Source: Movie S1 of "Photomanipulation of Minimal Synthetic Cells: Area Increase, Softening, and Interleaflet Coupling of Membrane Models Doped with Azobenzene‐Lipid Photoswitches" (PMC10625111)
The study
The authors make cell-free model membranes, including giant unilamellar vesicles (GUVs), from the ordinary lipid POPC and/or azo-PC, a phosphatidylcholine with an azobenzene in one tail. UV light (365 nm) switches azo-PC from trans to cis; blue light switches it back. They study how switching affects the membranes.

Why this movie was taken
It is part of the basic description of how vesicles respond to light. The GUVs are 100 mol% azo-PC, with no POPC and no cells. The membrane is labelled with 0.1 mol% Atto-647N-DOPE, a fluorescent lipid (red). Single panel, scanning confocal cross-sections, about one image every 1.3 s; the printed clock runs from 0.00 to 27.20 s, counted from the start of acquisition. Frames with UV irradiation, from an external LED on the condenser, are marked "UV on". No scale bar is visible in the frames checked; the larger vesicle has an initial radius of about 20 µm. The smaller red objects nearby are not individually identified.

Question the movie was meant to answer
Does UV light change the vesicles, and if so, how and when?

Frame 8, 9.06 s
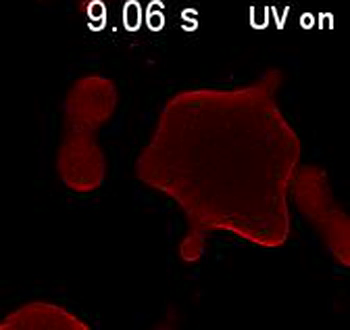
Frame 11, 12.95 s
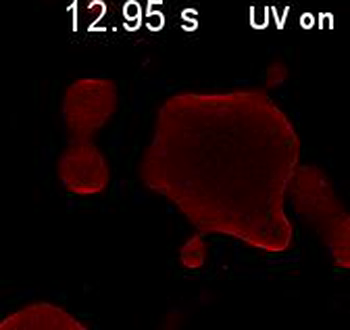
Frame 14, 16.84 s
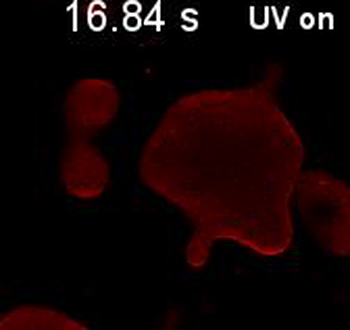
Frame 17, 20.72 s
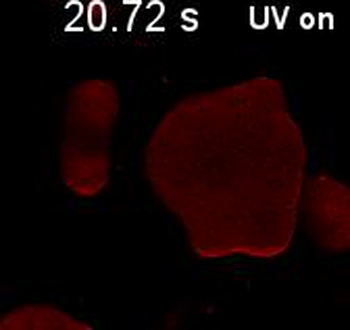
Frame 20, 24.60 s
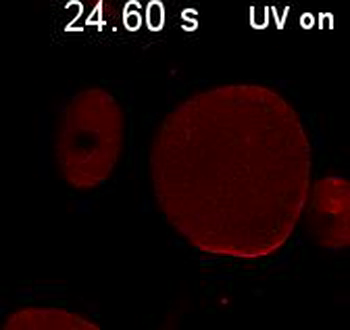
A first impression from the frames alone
Two separate objects pass through the same order of shapes, several seconds apart, as if preferred curvature goes from outward to inward under constant UV. Seen: the left object goes from oval to elongated dumbbell (waist clear by frame 8, narrow around frames 11-13), back to a rod (frame 17), then to a shorter, wider oval with a dark centre (frames 18-21) that shrinks to a sharp spot and becomes a bright patch in frame 22. By eye its length rises by about 30% and returns to about its starting value, while it ends slightly wider. The right object goes from elongated to shorter and rounder, shows a dark centre (about frames 13-14), a thin bright line (frame 15), then a bright internal patch (frames 18-22). The dark-to-bright order is therefore shared, but the right object is about 4-6 frames earlier. Established: in bending-energy and area-difference models, dumbbell, prolate, discocyte and stomatocyte follow one another as preferred curvature or leaflet area difference falls. Inference: a dark centre would be a dimple leaving the plane and a bright patch an inward pocket or fold. A single focus drift would not easily give the same order at different times. The notes treat these as unresolved local spots, not as one ordered trajectory.

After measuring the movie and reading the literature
Two vesicles show dark, then bright centres
Under steady UV light, two of two small vesicles made of a light-switchable lipid first lengthened, then developed a dark centre and ended with a bright one, about eight seconds apart, which may mean that the membrane folded inward, though no three-dimensional image tests this.

What cannot be tested comes first. There is no z-stack, no outer dye and no volume measurement, so whether membrane folded inward, and why, is inferred.

What is seen: pure azo-PC gains 20-30% membrane area under UV, and the authors describe outward buds that are re-absorbed. In this movie 2 of 2 small vesicles beside the large one go from a dark centre to a bright one. The left vesicle lengthens from 95 to 142 px with a waist and returns to 88 px. Its centre falls to 0.11 of the object's median in frame 20 as an enclosed hole, shrinks in frame 21, and reaches 1.65 times the median in frame 22, the only frame with a bright centre. The right vesicle is darkest at frames 13-14 (0.24), shows a bright line at 15, then a body reaching 2.25. The lag is about six frames, near 8 s. The right vesicle is cropped, so its outward phase is not established: the full sequence is 1 of 2.

Against an inward fold: the large vesicle's interior/rim ratio climbs from 0.37 to 0.73 between frames 11 and 18, just when the right vesicle switches, so focus or flattening did change. The ratio is flat while the left hole closes, and the left outline does not shrink with it, which argues against simple drift there. The right vesicle has a bright rim spot from frame 9.

The paper's Fig. 1C, another field, gives mixed help. At 100 s about 5 of 7 small vesicles, by eye, hold bright bodies, several inside a crisp rim, and 0 of the 2 largest do. One seems to pass from oval to budded pair to round with an inner body, but it already has a bright spot at 0 s. The text is silent on these bodies. I put inward pockets at about 60%.

A change in preferred curvature is untested, about 25%. A prolate of reduced volume 0.96 falls to 0.73-0.65 with 20-30% more area, approaching the range where cups are possible without any inward preference. A decaying outward bias might be enough; the paper's flip-flop estimate of about an hour leaves that decay unexplained.

Movies S2, S3 and S8 show no inward stage, 0 of 3, but differ in composition, and S2 and S3 are short. The nearest paper, PMC9780837, reports budding and, less often, invagination in azobenzene vesicles. PMC11187966 found inward tubes only with salt asymmetry. What remains new is the order within one vesicle under constant light, resting on one measured case.

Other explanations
1. Focus or axial change in convex vesicles (about 15%). For: the large vesicle's ratio rises in frames 11-18, covering the right object's switch; left edge gradient halves. Against: ratio flat in frames 18-22 while the left hole goes 0.38 -> 0.11 -> 0.73 and then bright; the left outline does not shrink with it; a convex cap should not give a centre 1.65-2.25x the median. A small object's own tilt or axial movement is not excluded by the large vesicle.
2. Pre-existing inner vesicle or lipid lump coming into focus (about 15%). For: bright rim spot on the right object from frame 9 and on the Fig. 1C oval at 0 s. Against: in 2 of 2 objects the bright centre follows a dark centre at about the same place.
3. Waist of the dumbbell out of plane, or two lobes folding round a water gap (about 25% as the source of the dark phase). For: darkening starts at the waist and deepens continuously. Against as a full account: the bright body persists in the right object. It may be a route into a cup shape.
4. Passive reduced-volume route without curvature reversal (about 50% as driver if the pocket is real).
5. Photo-oxidation or volume loss (about 15% contribution): the paper invokes oxidation for 15-20 min sweeps; these events occur within 27 s; volume not measured.

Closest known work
Nearest: PMC9780837 (opened, keyword passages). POPC/cholesterol GUVs with an azobenzene amphiphile show prolates, pearling, budding and less often invaginations under UV, explained by area-difference elasticity. Same: light, azobenzene, invagination, same theory. What is left as new: the two phases one after the other in one vesicle, in pure azo-PC, under constant UV, and that rests on the single left vesicle plus one inferred Fig. 1C sequence.
PMC11187966 (opened, passages): 50% azo-PC GUVs store UV area gain in inward nanotubes under salt asymmetry; without salt only large fluctuations and no tubes, which speaks against a general inward tendency.
PMC6096984 (opened, passages): F-azo, area gain and outward budding; no inward passage found.
PMC9536078 (opened, passages): photolipid-doped GUVs, 48% of 25 budding; reversal by green light.
PMC9221121 (opened, passages): photolipid area response in a field; no shape sequence.

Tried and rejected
Duplicate or spliced frames: none. Pure focus drift: tested with the large vesicle's ratio; a change is real, weakens the right object, but is flat while the left hole closes. Right object's length: not measurable. Its early core maxima: crop-edge values, discarded. Delay versus size or UV dose: not testable with two objects. Bleaching: left integrated signal 395k -> 235k by frame 18, then 266k; global dimming cannot make a local hole. Size rule (small invert, large do not): dropped, because it rests on by-eye counts in one still. 'Inner bodies absent before UV' in Fig. 1C: withdrawn, because at least one vesicle has a spot at 0 s. S6 opened, not viewed; no calls left for it.

